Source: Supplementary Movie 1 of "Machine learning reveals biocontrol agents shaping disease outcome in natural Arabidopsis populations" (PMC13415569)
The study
The authors compare the leaf microbiomes of wild Arabidopsis thaliana plants with and without white rust, caused by the oomycete Albugo laibachii. They use machine learning to pick out microbes linked to either state, then test some of these with Albugo.

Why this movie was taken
One microbe chosen for testing is the cercozoan Rhogostoma epiphylla (strain CCAP 1966/12). For microscopy, Rhogostoma cells and Albugo spores, each at about 100,000 cells/mL, were mixed on slides or in a plastic Petri dish and viewed 2-8 days later on an Axiophot and/or an inverted LSM880 microscope. The images are greyscale with no visible colour marker or label. The file has 100 frames in a single panel; the first and last frames show different fields, apparently at different magnifications, so it may join several clips. Frame interval and scale are not given. The paper does not say which cell in the frames is which.

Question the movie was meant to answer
How do Rhogostoma cells behave in a solution containing Albugo spores?

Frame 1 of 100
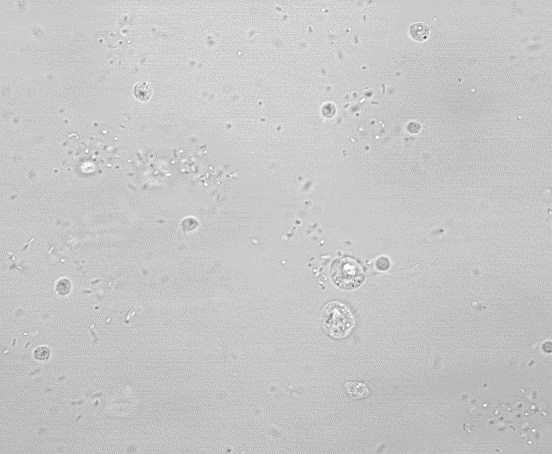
This is a microbial encounter that would normally play out in the water film on an Arabidopsis leaf. Albugo laibachii is an obligate biotroph. Its sporangia, once wetted, are known to release biflagellate zoospores that swim, round up as walled cysts and germinate to enter the plant. Rhogostoma is a small amoeba in a thin organic theca. It is known to push fine filopodia through a slit on its underside, glide on surfaces and engulf bacteria and small eukaryotes. The test is whether it merely shares space with Albugo spores or seeks, handles and eats them, which would remove inoculum before infection.

For now the community is mostly dispersed. Two large cells are packed with granules and refractile inclusions, like food vacuoles or storage lipid, and are probably Rhogostoma, though sporangia are not excluded. The scattered, smaller round cells, about half as wide, are probably zoospores or cysts. Rods and dots the size of bacteria lie in patches, including beside one large cell, so the amoebae probably have other prey too. That large cell sits next to a small round one with a faint thread nearby, possibly a filopodium or flagellum. Both outlines remain separate, so there is proximity but no visible engulfment.

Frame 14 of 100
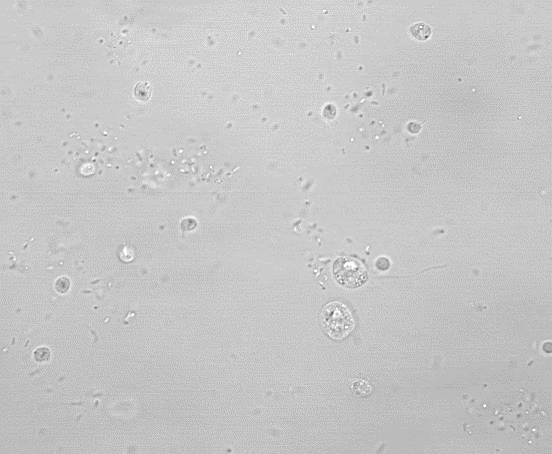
The thread between the large granular cell and its small round neighbour is a motile appendage. It sweeps up, down and around, curls into a loop, then stretches out to about twice the large cell's width. Such wide bending favours a beating flagellum, driven by dynein sliding microtubules, over a filopodium, though a waving filopodium remains possible. Its base seems to lie against the large cell, whose inclusions shift as it turns and nudges sideways. If so, my provisional naming of that cell as Rhogostoma is weaker: it could be an Albugo zoospore or another flagellate.

The neighbour stays put and whole, so contact has not become capture. Other cells are alive too: the granular, spindle-shaped one becomes rounder and shifts slightly, by deforming or tumbling, and a smaller cell keeps a short, shifting projection. Another cell enters the focal plane, either swimming or settling. The bacterial patches hardly change, suggesting surface-attached cells and no obvious grazing yet.

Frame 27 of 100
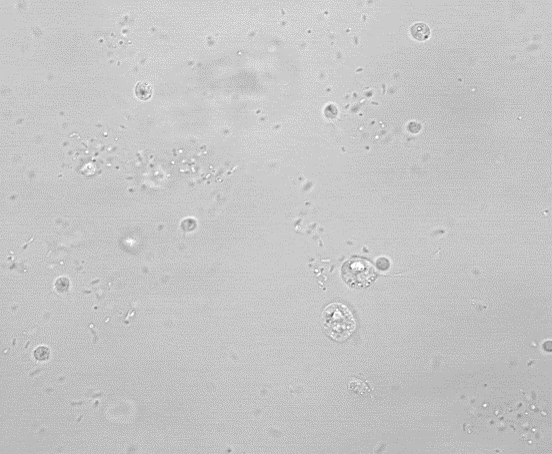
The large granular cell now crawls or is pulled toward its small round neighbour, closing the gap until their outlines touch. It leaves the bacteria beside it where they were, so the cell itself is moving rather than the fluid. Its body tapers toward the base of the motile thread, which swings upward, curls, sweeps back down and bends into a hook while the cell advances. The thread therefore sits at the leading end. A beating flagellum that draws the cell forward would fit, but so would a waving filopodium with adhesion elsewhere, so identity stays open.

The neighbour does not move or change shape, and no cup forms around it. This is contact without visible uptake, and chance collision remains as plausible as prey seeking.

The granular, spindle-shaped cell, by contrast, shows a flattened flank lined with bright granules and, for a few frames, a short tail-like projection. It may be an amoeba putting out a pseudopod, or a cell rolling to show one.

Two blurred bodies pass out of the focal plane while the settled cells stay put, so they are swimming or drifting independently. The second large cell barely changes.

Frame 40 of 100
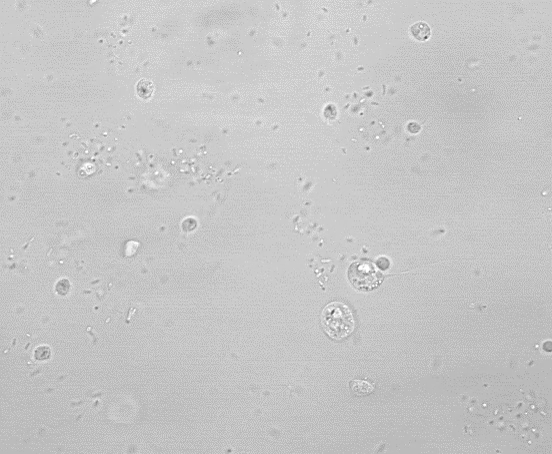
The large granular cell keeps advancing at about the pace of its approach, so contact has not yet braked it. It covers roughly a fifth of its own width over this interval, pressing against its small round neighbour and starting to slide beneath or past it. A gap opens between it and the bacteria it left behind, and the refractile inclusions travel with the body. The tapered front rounds up against the neighbour, which stays fixed and intact. That suggests the neighbour is stuck to the surface and deflects the cell rather than being pushed. No cup or displacement marks uptake, although partial overlap could hide an early attachment.

The appendage still leads. It swings up and away, then straightens ahead of the cell to about twice the body width. Forward reach during surface-hugging movement resembles flagellate gliding known from other cercozoans, but Rhogostoma is described as creeping with filopodia [PMC7463998], so this cell's identity remains uncertain.

Elsewhere, the spindle-shaped granular cell rounds briefly and lengthens again while staying put, consistent with shape change or rolling. The refractile body that flips in place looks angular, so it may be a tumbling particle, not a cell.

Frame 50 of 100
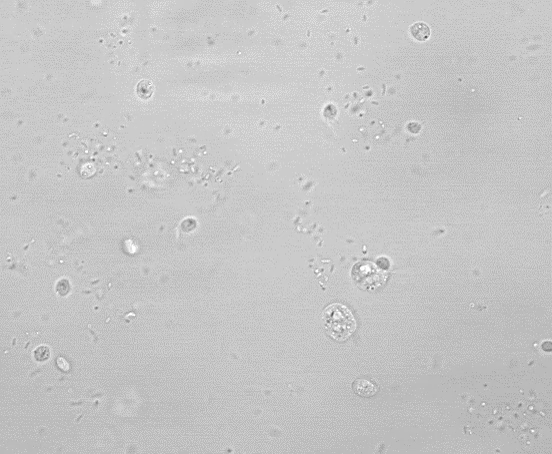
The large granular cell pauses against its small neighbour, then slips onward. It holds its position for about six frames, and over the last four its rear and front edges both move forward again. Its body now bulges farther around the neighbour's lower side, and their outlines overlap more, while the neighbour stays fixed, round and whole. This fits a mobile cell squeezing past an anchored one; overlap still does not show ingestion. Its long appendage whips from straight to tightly curled, arcs outward and finally folds close or leaves focus. Such rapid, reversible bending further favours a flagellum.

Several small round cells hold position, and at least two now show short, thin projections, one shifting repeatedly at its base. They could be tethered flagellates or filopodia-bearing amoebae, so my earlier naming of the small cells as zoospores or cysts is insecure.

An oval cell suddenly appears beside a settled one, indicating fast swimming or drifting. The flipping refractile body briefly looks round and textured, so it may be a tumbling cell after all. The bacterial patches stay intact.

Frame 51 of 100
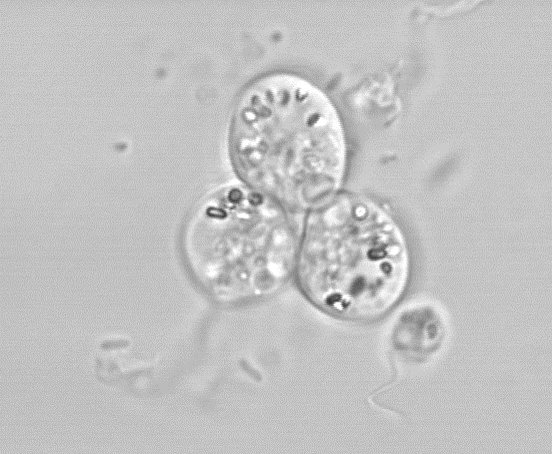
The movie cuts to a different field at higher magnification, so the outcome of the earlier encounter is not shown. Here three large granular cells press together, flattening where they meet but apparently keeping separate boundaries. They are probably Rhogostoma, gathered on shared food or left together after divisions; one frame cannot separate these, and overlap could disguise fusion. Each is about four free bacterial rods across, much the same proportion as the large cells of the first field. Each holds sharply outlined rods and spheres near its edge. Some rods approach the free bacteria in size, so they may be ingested prey, but crystals or storage granules fit too.

Beside the cluster, a small round cell, about half as wide as a cluster cell and two rods across, carries a long, kinked thread, very likely a flagellum. It matches the small round cells of the first field in relative size, so it may be of the same kind: an Albugo zoospore or another, bacteria-eating flagellate. It lies very close to the cluster but remains outside and whole.

A broad, faint stalk runs from one cluster cell to a thin sheet beside a bacterial rod, possibly a pseudopod partly out of focus.

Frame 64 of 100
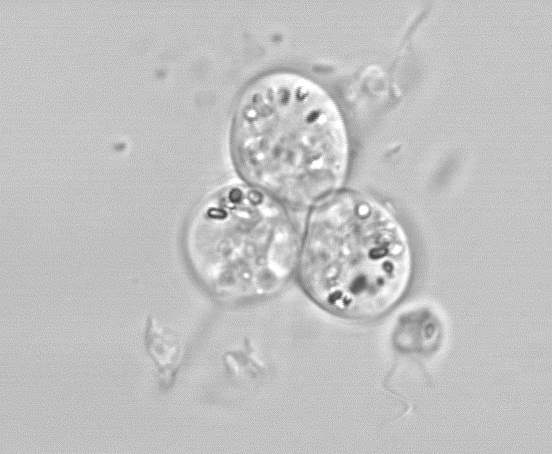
The large clustered cells now feed, or at least handle prey, with pseudopodia while their bodies stay put, which strengthens their identity as Rhogostoma. From one cell a faint stalk leads to a thin, C-shaped sheet beside a bacterial rod. The rod turns as the sheet curls up around it, and the sheet closes into a rounded pocket in which the rod can no longer be made out. The pocket then narrows into a granular spindle and swings toward the stalk, suggesting capture and partial retraction driven by actin. The rod is not seen entering the cell body. In other Rhogostoma species, broad lamellipodia as well as filopodia are known [PMC7463998], so such a sheet is not out of place.

Near a second rod, a spiky, ruffled sheet comes into focus and touches its side; the rod stays visible at the sheet's edge, so this is contact only.

The small round cell shows two flagella springing from the same end, one undulating and nearly twice the body length, the other short and straight. That fits a chrysomonad such as Spumella, a bacterivore with one long and one short flagellum [PMC8577464], better than an oomycete zoospore, whose two long flagella beat in opposite directions in Phytophthora [PMC9068220]. It beats in place, whole and uncaptured.

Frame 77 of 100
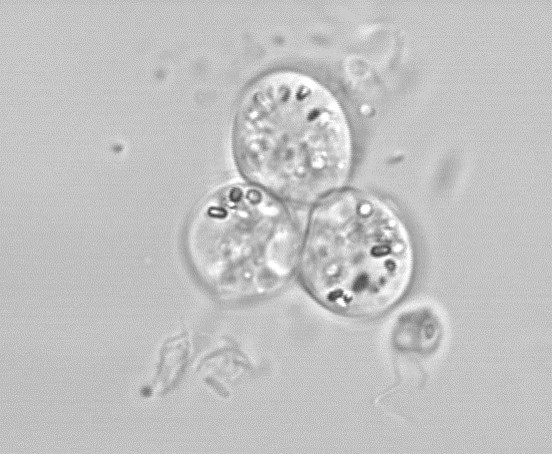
The pseudopod that closed around a rod now appears to lose its prey. As it swings on its stalk, a dark, bacterium-sized body emerges from its side and comes to sit at the tip of a tapering strand. This could be the same rod seen end-on, let go without being swallowed, or another bacterium. The sheet stretches into a narrow spindle and the stalk fades, through thinning or loss of focus. Such reshaping fits actin pushing a thin membrane sheet out and pulling it back. The neighbouring patch opens into a ribbed fan with the whole second rod still along its edge, touched but not taken in.

Near the upper cell, the long strand bends over and ends in a broad sheet. A small refractile sphere appears at its ruffled neighbour and moves along the cell's flank, perhaps carried by a pseudopod or merely drifting.

Inside the large cells, the sharp rods and spheres largely hold their places, showing no clear new uptake. A pale oval beside the upper cell's contact zone fades, as an emptying contractile vacuole would, though a focus shift is as likely.

The biflagellate breaks its beat once: for one frame its long flagellum folds into a loop against the body, then the short one lies bent across the front for a few frames before both return. Spumella is known to press bacteria to its body with the long flagellum [PMC8577464], so this may be a feeding attempt, but no prey is visible. It stays uncaptured.

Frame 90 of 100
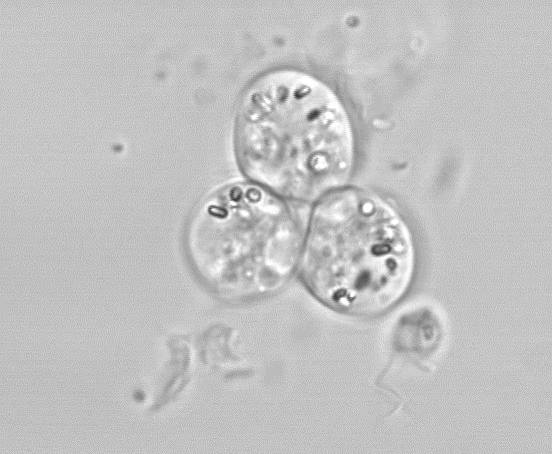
The clustered cells' apparent pseudopods keep reshaping without securing the bacteria below the cluster. The ribbed fan folds into a smaller, curled sheet, while the rod at its edge turns and ends up farther from it. That looks like lost or passing contact, not capture. The neighbouring spindle narrows and lengthens, and its dark particle comes away from the tip. The stalk back to the cell is still faintly visible at first but is lost by the end, so these sheets are probably still pseudopods, though separate thin amoebae remain possible.

Beside the upper cell, the small refractile body lengthens into view as a rod, so it is probably a bacterium turning from an end-on position. It moves outward and then along the cell's flank with the edge of the ruffled sheet close behind it. The sheet thins into a strand whose end reaches the rod. A pseudopod may therefore be pushing or holding it, but another free rod nearby also drifts, so carriage is not shown.

Inside the upper cell, a round, granular inclusion sharpens. Cytoplasmic movement may shift such vacuoles or droplets through focus; no uptake is visible.

The biflagellate keeps bending its long flagellum in place, its short one again folding briefly across the front, and remains free. If the rods are about 2 µm long, its body is about 4 µm, within the range of Spumella [PMC8577464].

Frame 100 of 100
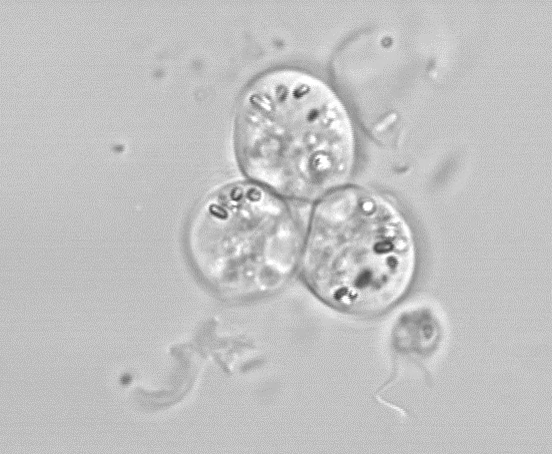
The apparent pseudopods are still exploring, and one now appears to touch a bacterium beside the upper clustered cell. The long strand along that cell's flank comes into focus and arcs away from it, with its lower end meeting the end of the refractile rod for several frames. The rod then swings to a new angle while a small, faint triangular sheet appears around the strand's end. This fits a filopodium holding prey and widening on contact, although a tumbling bacterium beside it would look similar. No uptake follows.

Below the cluster, the spindle bends into an arc and joins the ruffled sheet, which sends pointed branches toward the other rod. I treated these as two structures; they now look like one branched pseudopod or a thin separate amoeba. The dark particle moves farther off, uncaptured.

The large bodies and their inclusions barely shift, and the biflagellate keeps bending its flagellum in place, whole. This clip therefore ends with probable probing of bacteria, but no visible ingestion of a candidate Albugo cell.

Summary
Rhogostoma is known to creep and feed with filopodia from a slit in its theca, mainly on bacteria, with fungi and algae also taken [PMC7463998]. Wetted Albugo sporangia are known to release swimming zoospores that encyst before infection. No label shows which cell is which, and times are frame numbers only.

In the first field (frames 1-50), a large granular cell, possibly Rhogostoma, leaves its bacterial patch from about frame 10 and touches a small round neighbour by about frame 27. It advances steadily to frame 40, pauses, then slips on past (frames 46-50) without visible uptake. A long motile thread springs from its leading end. Bacterial patches persist.

The second field (frames 51-100) shows three large, closely pressed cells, probably Rhogostoma, with rod-shaped and spherical inclusions. A sheet on a stalk from one cell closes around a bacterial rod (frames 57-63). A dark, bacterium-sized body then emerges from it (frames 64-68) and drifts off, so the rod was probably released. Other sheets and strands touch rods without taking them in. Beside the cluster, a small biflagellate bends its flagella without leaving and remains whole. The large bodies barely move.

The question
The movie answers only partly. Its legend says that Rhogostoma feeds with its filopodia in a solution containing Albugo spores. The frames support handling of bacteria by stalked sheets and strands while the cell bodies stay put (frames 51-100), including one probable brief capture, but no prey is seen entering a cell. One large cell, less surely Rhogostoma, crawls or is pulled against and past a small cell (frames 10-50), and the cut hides what follows. The small biflagellate stays beside the cluster uneaten (frames 51-100).

I saw no ingestion of a candidate Albugo cell. This does not rule out predation, because no cell is securely identified as Albugo, earlier feeding could have been missed, and the clips are short. Without Rhogostoma-only or Albugo-only controls, attraction and any effect on spores remain untested.

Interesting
1. The biflagellate stays in place with one long and one short flagellum springing from the same end (frames 52-100). Once, its long flagellum folds against the body (frame 67), as Spumella does when pressing bacteria to itself [PMC8577464], although no prey is visible. If nearby rods are about 2 µm long, its body is about 4 µm. It may be a contaminating chrysomonad competing for bacteria, and the similar-sized small round cells of the first field may be the same. Confidence: moderate for the biflagellate, low for the others. Test: calibrate scale, sort single cells and sequence 18S rRNA.

2. Three large cells stay pressed together with flattened contacts (frames 51-100). They may be unseparated daughters or a feeding group that shares prey. Clustering: high confidence; cause: low. Test: track lineages from isolated cells with and without prey, and stain membranes to check for fusion.

3. Sharp rods and spheres persist inside these cells, mostly near the edge (frames 51-100). They could be swallowed bacteria, resident bacteria or crystals. Confidence in any one: low. Test: feed fluorescent bacteria, stain DNA and acidic vacuoles, use bacterial FISH and polarised light, and examine by electron microscopy.

